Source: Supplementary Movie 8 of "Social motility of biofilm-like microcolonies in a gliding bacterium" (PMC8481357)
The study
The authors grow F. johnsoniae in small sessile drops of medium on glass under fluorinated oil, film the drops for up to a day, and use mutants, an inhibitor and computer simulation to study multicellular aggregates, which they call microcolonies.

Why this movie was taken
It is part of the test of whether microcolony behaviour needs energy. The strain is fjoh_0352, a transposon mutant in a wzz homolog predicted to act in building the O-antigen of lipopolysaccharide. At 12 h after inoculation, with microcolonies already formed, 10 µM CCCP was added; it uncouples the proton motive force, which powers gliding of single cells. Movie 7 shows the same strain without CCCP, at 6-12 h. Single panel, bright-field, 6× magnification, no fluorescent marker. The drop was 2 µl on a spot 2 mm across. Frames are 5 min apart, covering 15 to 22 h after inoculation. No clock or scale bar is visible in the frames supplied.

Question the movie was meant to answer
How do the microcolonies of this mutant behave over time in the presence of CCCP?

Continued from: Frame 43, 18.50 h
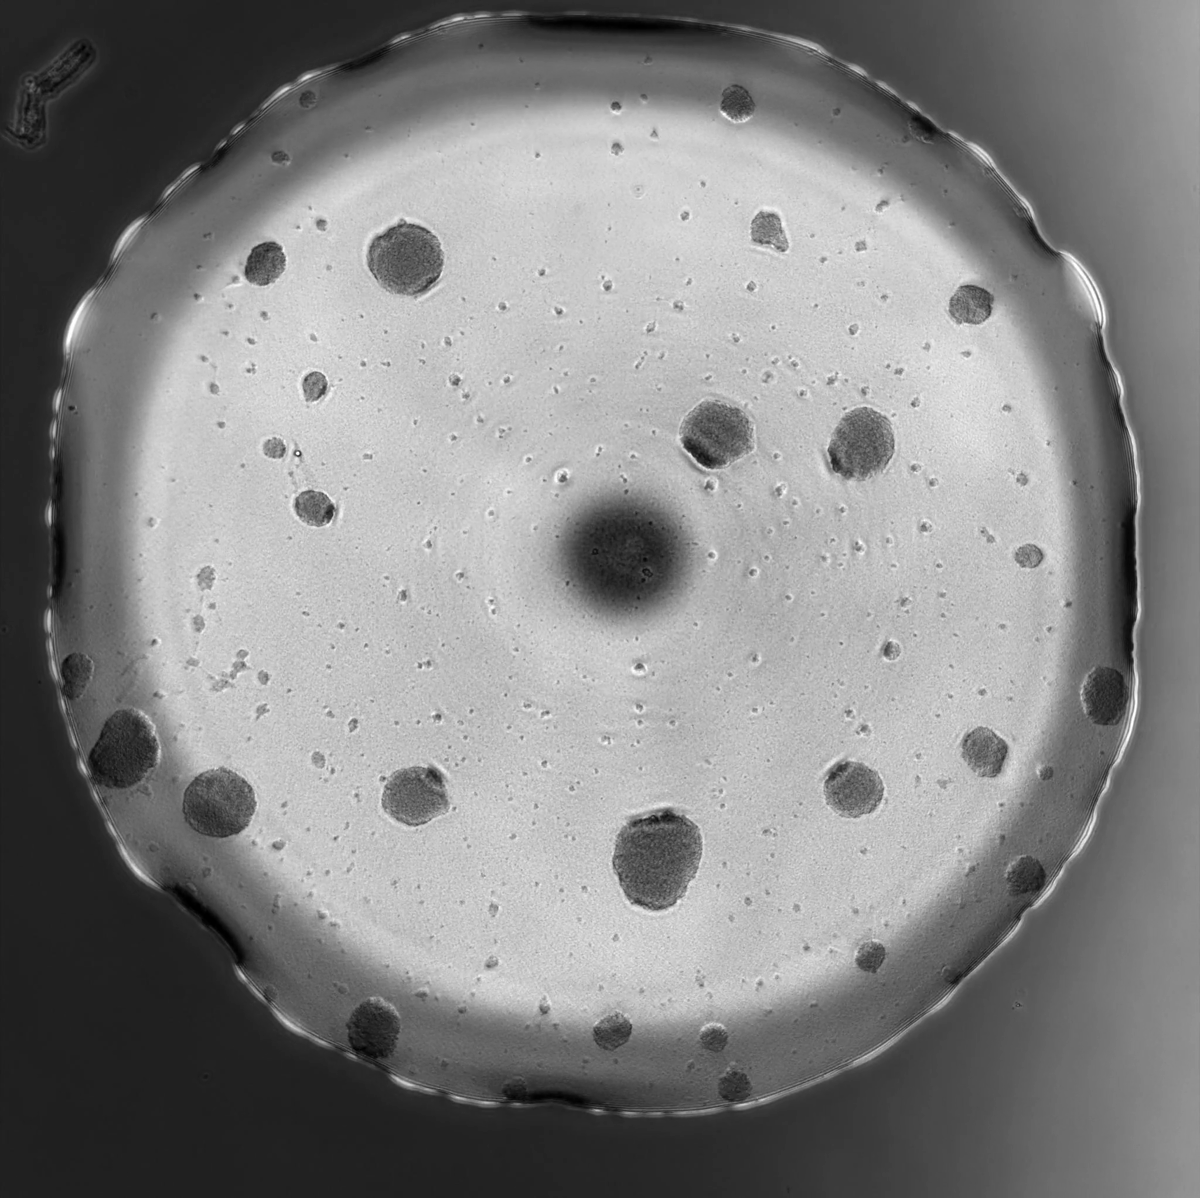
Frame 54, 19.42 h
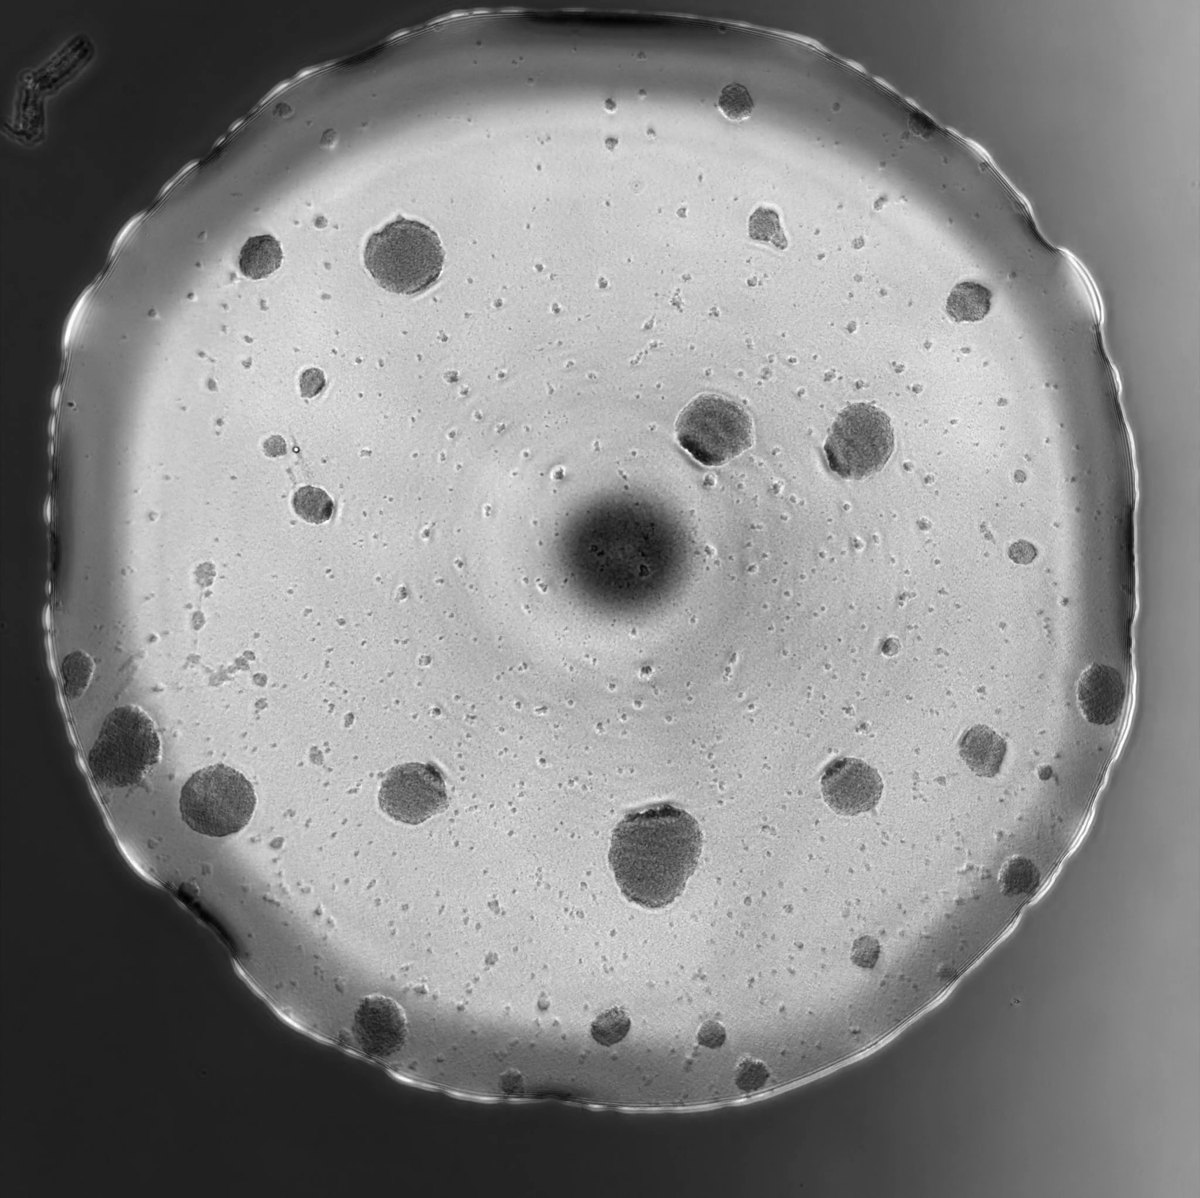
Cohesion persists while long-distance travel has almost ceased. By 7.4 h after CCCP the large interior microcolonies keep their places to within a few micrometres and do not fuse, and the wedge-shaped body still rests beside the large edge body as a separate mass. They are not unchanged, however: the large interior ones widen by about 4% and pale further, while the total light each blocks stays nearly constant. The same material spread over a larger area would look like this, so flattening or slight loosening is more likely than growth.

Residual movement is again mostly at the rim. One lower-edge microcolony moves very roughly 50 µm along the boundary by about 19.1 h, then backs up about 15-20 µm, while two neighbours slightly farther inside hardly shift. This second reversal fits either weak, unbalanced gliding or fluctuating interface flow, but not a steady current. Two small rim aggregates across the drop also change position, though I cannot tell which became which.

Loose cells and small clusters become more numerous between the microcolonies, by about 70% over 55 min. They may be dividing, settling into view or coming off the microcolonies; the movie does not show which. The beaded chain of small clusters persists, with another cluster moving up beside it. Their persistence shows that not all available cells join the large microcolonies.

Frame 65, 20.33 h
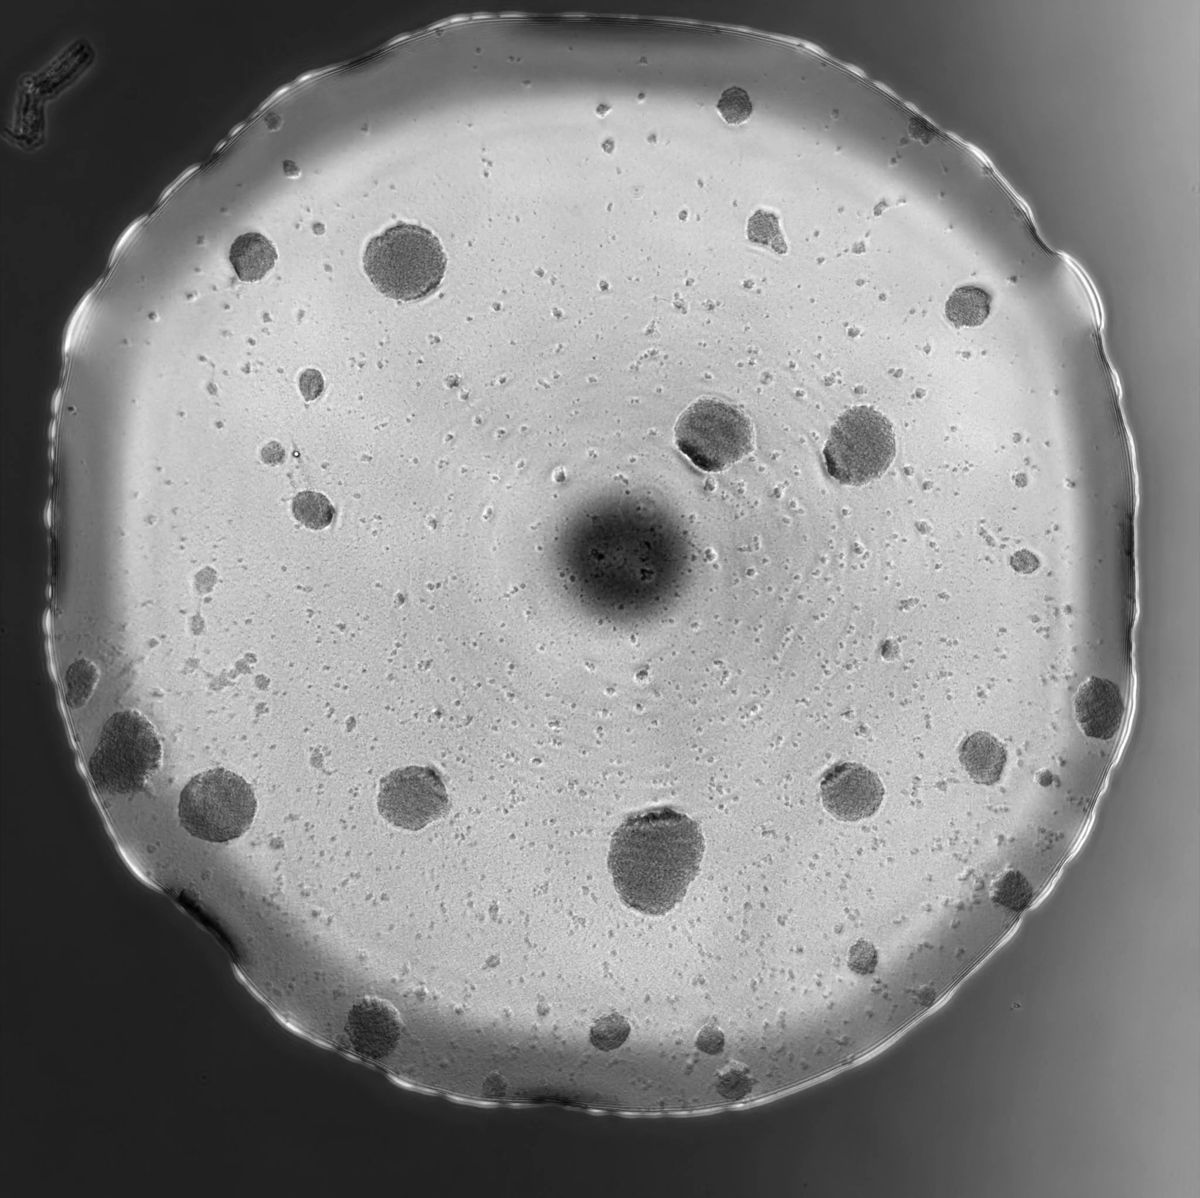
By 8.3 h after CCCP the microcolonies keep their cohesion but make no fast bursts. The large interior ones hold position and none fuse. They widen by another 3-4%, consistently from one to the next, and pale slightly while blocking about the same total light, which again suggests slow flattening or loosening with little net growth. The wedge-shaped body still rests unmerged beside the large edge body, so adhesion at rest appears sufficient.

Rim aggregates now creep steadily instead of reversing. The lower-edge one noted earlier covers about 35 µm over 55 min, others on that side up to about 25 µm, and a small aggregate on the far rim probably about 85 µm. All head roughly toward the side holding the large edge body, along both arcs of the rim, while neighbours slightly farther inside stay put. That shared direction favours passive drift from slight tilt, settling or interface flow over independent gliding, though the earlier bursts remain harder to explain this way. Single cells of this species glide at about 1.7 µm per second, and 10 µM CCCP rapidly and reversibly stops them [PMC8986121], so creep this slow needs no working motors.

Loose cells and small clusters grow about half again as numerous between the microcolonies, without being visibly drawn in.

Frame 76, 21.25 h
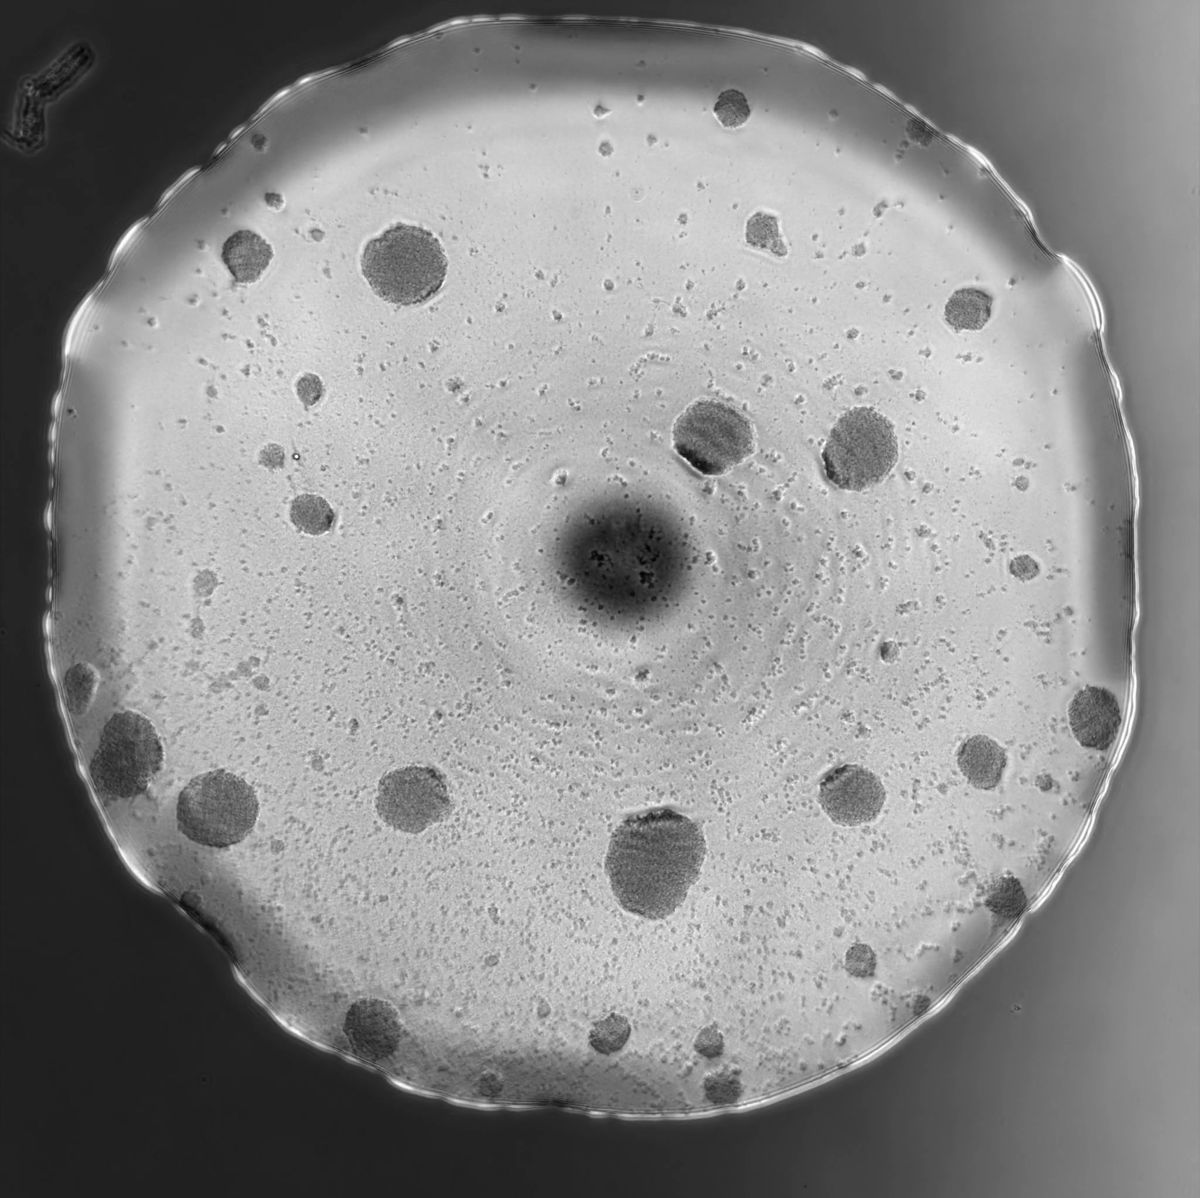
The microcolonies remain cohesive but show little sign of collective propulsion about 9.3 h after CCCP. None of the large ones merge, and the wedge-shaped body still keeps its own outline beside the large edge body. This supports adhesion as sufficient for holding an aggregate together, though not for driving fusion.

Rim aggregates keep creeping toward the same side: two small ones on the far rim cover roughly 45 and 65 µm, and those on the opposite arc about 15-20 µm. The large interior microcolonies do not join this drift; they stay within about 2-4 µm of their places, so whatever carries the rim bodies acts mainly at the boundary. Loose cells and small clusters increase by about 60%, most strongly on the side toward which the rim bodies creep, as settling or interface flow would produce, although division or shedding could add to it.

The large interior microcolonies widen by about 3-6% and keep paling, so the total light they block hardly changes. Growth should have raised it. Slow loosening or flattening fits better. In an untreated drop of this strain (Supplementary Movie 4), paling microcolonies began to widen at about 19 h and had mostly dispersed by 21 h; here the bodies spread far more slowly and keep clear edges.

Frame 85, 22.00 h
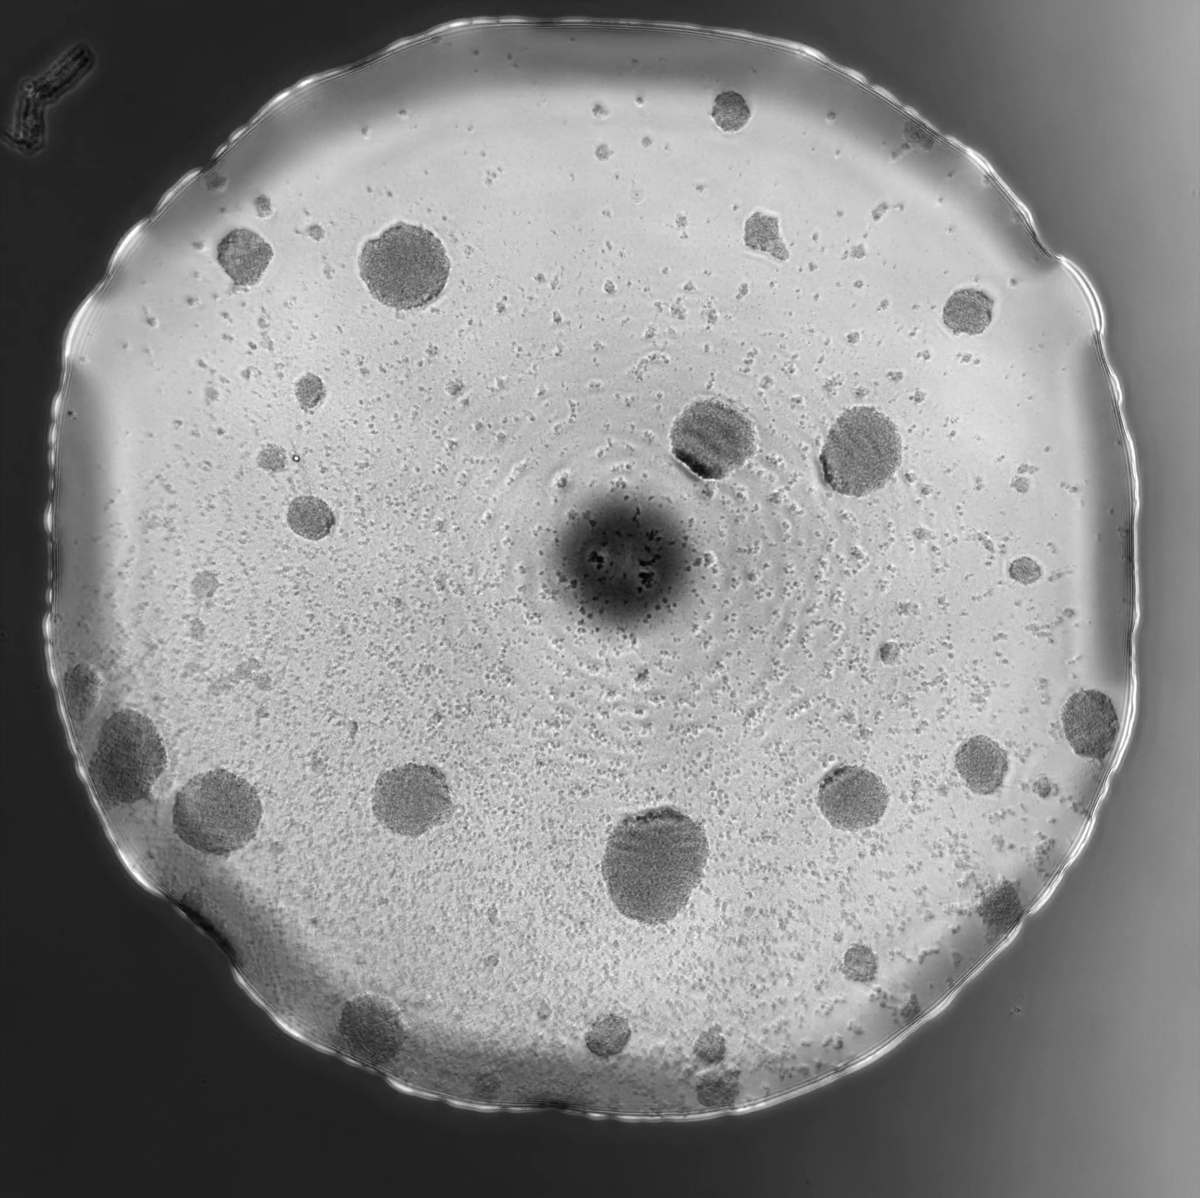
By 10 h after CCCP the microcolonies stay cohesive and nearly immobile, but they are slowly spreading. The large interior ones widen by roughly another 6-9% and pale further, while the total light each blocks stays about constant. Growth should have increased it, so loosening or flattening is more likely, and some cells may be leaving the surface. Loose cells and small clusters become denser over the whole drop, most of all toward the side where drifting bodies have gathered. Some of these cells have probably divided, which would mean that uncoupling is incomplete or fading, but shed or settling cells would look the same.

Fast collective travel does not return with this spreading. Most rim aggregates creep about 10-25 µm toward the same side; one small aggregate on the far rim probably covers about 100 µm, if I have followed the right one. The gap between the wedge-shaped and large edge bodies narrows, mainly because both widen, but they do not fuse.

Overall, cohesion outlasts fast travel and fusion. Microcolonies of the untreated mutant (Supplementary Movie 4) and of the wild type with CCCP (Supplementary Movie 6) have largely come apart by this age, whereas these keep defined outlines. The early bursts fit residual gliding, and the late creep fits passive drift, but neither cause is proven here.

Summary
F. johnsoniae* microcolonies are dense aggregates held together by cell-cell adhesion. Single-cell gliding needs the proton motive force, and 10 µM CCCP stops it rapidly and reversibly [PMC8986121]. Yet three hours into CCCP, at 15-16 h, these mutant microcolonies still travelled. Several interior ones moved roughly 100-200 µm in that hour, in different directions, and edge aggregates fused in pairs and threes. They also drew in their fuzzy rims, and one further edge fusion followed at about 16.4-16.6 h. By 17.6 h interior travel had mostly stopped. Rim movement faded by about 18.5 h, with small reversals into 19.4 h. From 18.5 to 22 h the large interior microcolonies shifted only about 3-10 µm and did not fuse, while rim bodies crept toward one side of the drop. Between 16 and 18.5 h the large interior microcolonies shrank by about a tenth and lost about half of the light they blocked; from 18 h they widened slowly as loose cells multiplied around them. Adhesion can explain the lasting cohesion. The early bursts fit residual gliding, but that cause is inferred.

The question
In CCCP the mutant's microcolonies stay cohesive but progressively stop travelling and merging, ending as separate, nearly stationary bodies. The movie answers this clearly as a description. Comparing 15 and 16 h shows the early movement and fusion; 18.5, 20.33 and 22 h show the arrest. It answers the energy question only partly. Untreated mutant microcolonies at the same ages (Supplementary Movie 4) moved at typically 50-200 µm per hour at 15-17 h and also slowed, to about 20 by 19 h, before dispersing. Slowing with age therefore does not need CCCP, although the arrest here, at about 3 µm per hour, is more complete. Wild-type microcolonies with CCCP (Supplementary Movie 6) hardly moved from 15 h on, below about 10 µm per hour, against about 25-30 without it (Supplementary Movie 1). CCCP thus fits a block of travel in the wild type, but in this mutant drop travel outlasted treatment by hours. Each condition is a single drop.

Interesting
First, the microcolonies lost optical density and later spread. One large interior body shrank from about 157 to 131 µm by 18 h, then regained 156 µm by 22 h while growing paler throughout. The light it blocked halved between 16 and 18.5 h and then stayed level, so the late widening is probably loosening or flattening with little net growth. Untreated mutant microcolonies passed through a similar shrinking and paling and then dispersed, so CCCP may delay dispersal. I am confident of the size and paling, not of the cause. Confocal volumes, viable counts and CCCP added at different ages would test it.

Second, between about 15.25 and 16 h many rod-like free cells gave way to small, compact clusters while the large microcolonies tightened. A shared change in surface adhesion could do both. I am moderately sure of the timing; high-magnification imaging and adhesion mutants, with and without CCCP, would test it.

Third, the same nominal dose stilled wild-type microcolonies but not, at first, these. The mutant's larger bodies, or the polysaccharide cores reported for them, might shield inner cells from CCCP, or the drops may have received different effective doses. This is a guess. A membrane-potential dye within microcolonies of both strains, matched for size, would test it.

